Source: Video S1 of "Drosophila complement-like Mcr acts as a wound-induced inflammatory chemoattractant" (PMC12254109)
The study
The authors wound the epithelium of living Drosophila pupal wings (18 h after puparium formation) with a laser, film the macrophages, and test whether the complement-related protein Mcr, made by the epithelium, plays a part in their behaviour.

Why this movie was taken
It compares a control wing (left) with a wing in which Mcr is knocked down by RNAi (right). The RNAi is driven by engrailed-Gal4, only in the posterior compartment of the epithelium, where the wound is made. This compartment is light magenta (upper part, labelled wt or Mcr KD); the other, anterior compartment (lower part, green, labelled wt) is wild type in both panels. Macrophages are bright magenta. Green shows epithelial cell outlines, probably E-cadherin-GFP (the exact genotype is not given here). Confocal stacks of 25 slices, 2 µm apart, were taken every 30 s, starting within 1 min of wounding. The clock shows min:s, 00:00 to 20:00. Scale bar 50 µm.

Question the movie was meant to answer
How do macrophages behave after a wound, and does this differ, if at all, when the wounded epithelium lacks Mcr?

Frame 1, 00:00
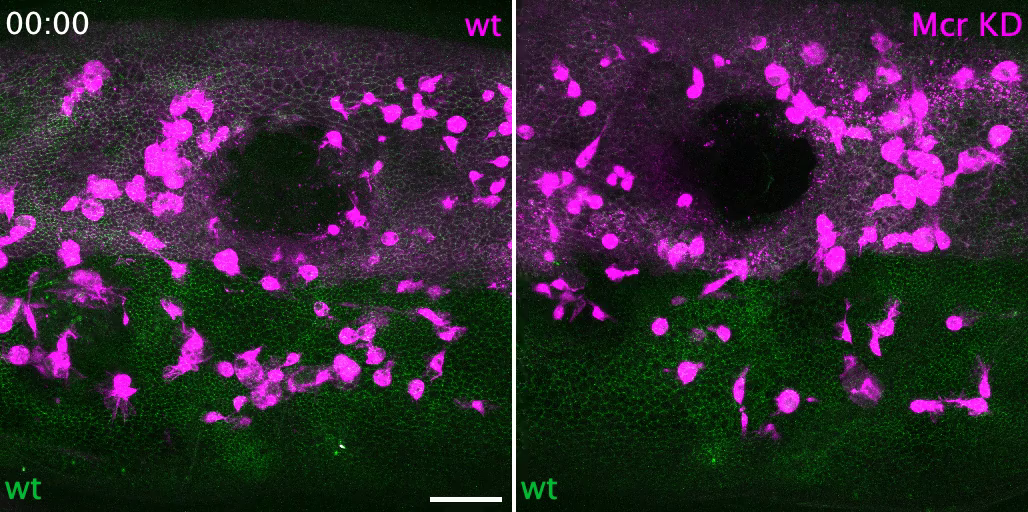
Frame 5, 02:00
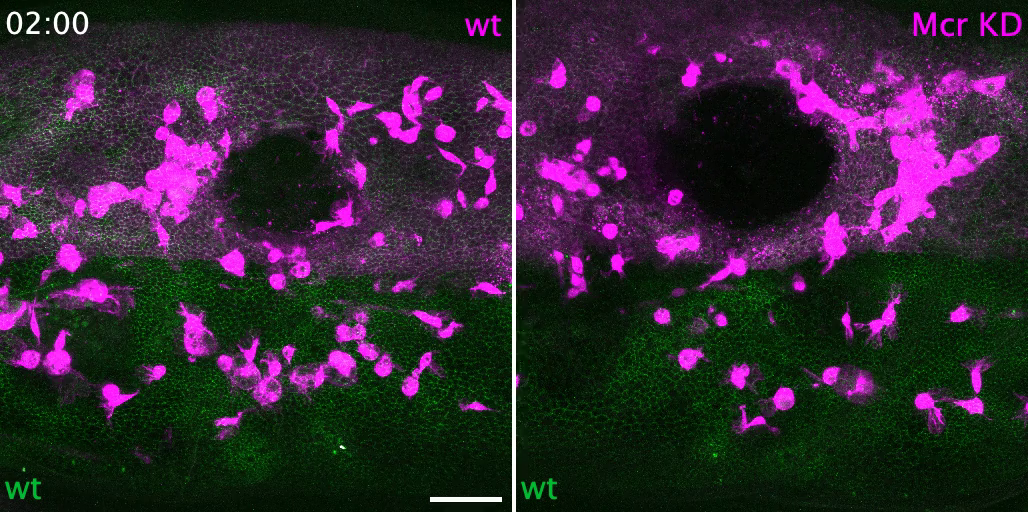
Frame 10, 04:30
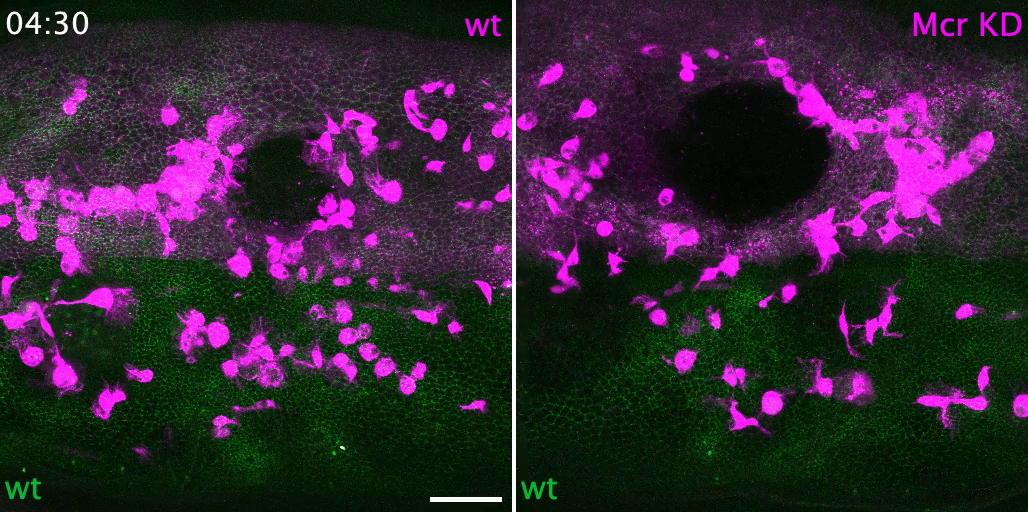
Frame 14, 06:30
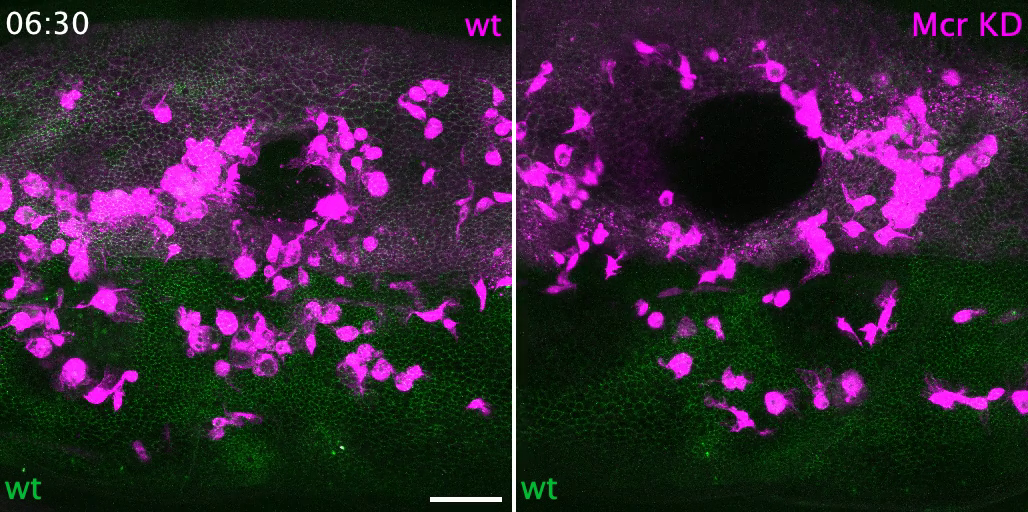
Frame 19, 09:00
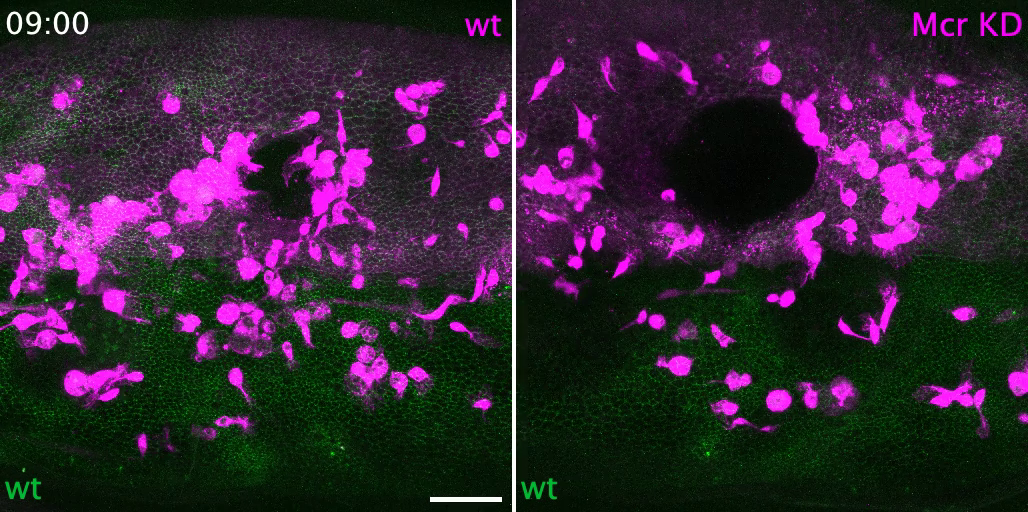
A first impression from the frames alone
Macrophages over Mcr-deficient epithelium reach and hold the rim but never spread into the wound. Seen: knockdown macrophages keep changing shape, link and unlink, and one clump stays on the rim for most of the movie, yet none visibly spreads inside. Control macrophages cross their margin within about 4-5 min and bridge the wound by about 13:30. Cells already in contact with the rim have little distance to travel, so a weak long-range attractant alone does not readily explain their failure. Inference: epithelial Mcr may be needed for entry as well as guidance, as a short-range cue, opsonin-like tag or adhesive substrate. One wing per condition and different wound sizes limit this.

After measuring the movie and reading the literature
Few immune cells enter wounds lacking Mcr
In one filmed fly wing whose wounded skin lacks the complement-like protein Mcr, the few immune cells at the wound edge barely enter the hole, but this wound also widens and stays open, so the movie cannot show that Mcr controls a separate entry step.

The first reader noticed that macrophages beside a Mcr-deficient wound stay at its edge, while control macrophages spread into theirs, and proposed that Mcr is needed for entry as well as guidance. The test this needs, entry per rim contact in matched wounds, cannot be run on these movies.

The contrast itself is real, in one wing per condition. Control lamellae cross the margin from about 3-4 min and bridge the gap by about 15 min. Knockdown macrophages never fill more than 0.9% of the hole in sampled frames; the same measure reads about 24% in the control. But one rim clump does push 6-8 um past the fitted edge around frames 29-35 and then recedes, and few cells hold the rim: 8-14% coverage of the surrounding 10-um band, against 54% at the end in the control. Rim cells remodel at control rates, though those at 15-40 um are less active.

The wounds begin alike, 5402 and 5587 um2, but the knockdown hole widens to about 8900 um2 within 3 min and ends near 7200, while the control gap almost disappears. A second knockdown wing also stays open.

The half-knockdown movie is the nearest available test. Of at least two macrophage nuclei at the Mcr-deficient margin, one near the compartment boundary waits some 15 min and then lies inside the hole; another, far from wild-type margin, stays outside. Contact with a Mcr-deficient margin is thus compatible with entry, which favours a diffusible cue over a tag or adhesive substrate, but two cells cannot decide it. The argument that rim cells have little distance to travel is weak: without a source, a cell has no direction in which to cross (inference).

The source paper reports the main result: 1-3 recruited macrophages per knockdown wing against 14-22 in controls, five wings each, repeated in Figure S2. It reads this as lost chemoattraction, with speed unchanged and directionality reduced; bias near knockdown wounds is lower, not zero. It does not score entry after contact, and its parameter fit excludes the first 0-70 um. Separable arrival and spreading are known in larvae, through Pvr.

What I did not find discussed is the gaping knockdown wound. Mcr mutants have slow dorsal closure in embryos, yet one cora and one Nrx-IV knockdown wound shrink at first, as does the half-knockdown wound. Wound area should be measured across existing replicates; two filmed wings cannot exclude variation in laser damage. The entry hypothesis remains untested and unnecessary.

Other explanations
1. Altered wound mechanics or missing substrate as the main cause (about 17%; a contributor is more likely). For: from equal size the KD hole grows about 1.6-fold in 3 min and stays open; the second KD wing goes from 3827 to 4362 um2 while its control falls from 2823 to 863; the floor is very dark. In Video S2 one Nrx-IV and one cora KD wound shrink at first (late values confounded) and are entered. Against: in S4 cells enter a hole that also looks dark, and that half-KD hole does shrink, from 3484 to 1115 um2.

2. Separate short-range entry, opsonin-like or adhesive role of Mcr (about 10%). For: a rim clump held about 20 min with only a transient 6-8 um protrusion; one S4 nucleus at the KD margin does not enter. Against: another S4 nucleus does; the authors note Mcr lacks the thioester motif needed to bind and opsonize membranes. Not tested directly; no rescue with secreted Mcr exists in the movies.

3. Macrophages near the wound injured or immobilised (about 3%). Against: rim turnover equals control here. For: lower KD turnover at 15-40 um, and in Video S3 KD dots within 12 um of the rim are nearly static (median 0.6 um per 5 min, 80 segments, against 5.9 um in control, 51 segments). Many of these small regular dots may not be macrophage nuclei, so this is unsettled.

4. Focus or projection: entering cells lie below the stack. Cannot be excluded from projections, but no large out-of-focus signal fills the hole.

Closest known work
Nearest, PMC12254109 (opened; the source): same empty KD wounds, read as lost chemoattraction; no separate entry score. What is left as new is only the untested entry idea and the undiscussed gaping KD wound.

PMC8728012 (opened by passages): larval hemocytes are captured at the wound surface and then need Pvr/Pvf1 to spread. Same kind of idea, arrival and spreading as separable steps; differs in stage, passive capture rather than migration, and gene.

PMC9553006 (opened by passages): Mcr, cora and Nrx-IV mutant embryos close the dorsal hole more slowly and tear, attributed to adhesion with similar tension. Same gene and a closure defect; no laser wound closure or macrophages. There all three genes share the defect; here one cora and one Nrx-IV KD wound shrink at first.

PMC11449448 (only its abstract passage returned): pupal wing wound re-epithelialisation with macrophage ablation; bears on whether absent macrophages could slow closure, not on Mcr.

PMC6122984 (abstract only): macrophage extravasation to pupal wing wounds through Tre1/Rho, a separable step, but across vein walls.

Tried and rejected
First ellipse fits gave no result or failed; a robust fit worked for KD but failed in late control frames, so the hull of the dark hole was used. Immobilised rim cells: rejected for this movie by equal rim turnover. Automated inside/rim nucleus counts not used as an entry rate: the hull shrinks around entered cells (the S4 wild-type control also reads only 0-1 inside) and small dots are of uncertain identity. Entry per contact could not be estimated. Unequal starting size: rejected at frame 1 (ratio 1.03). Video S2 wound areas used only for direction: panels are stretched and late values confounded (the entered Nrx-IV wound reads 0, cora rises again).

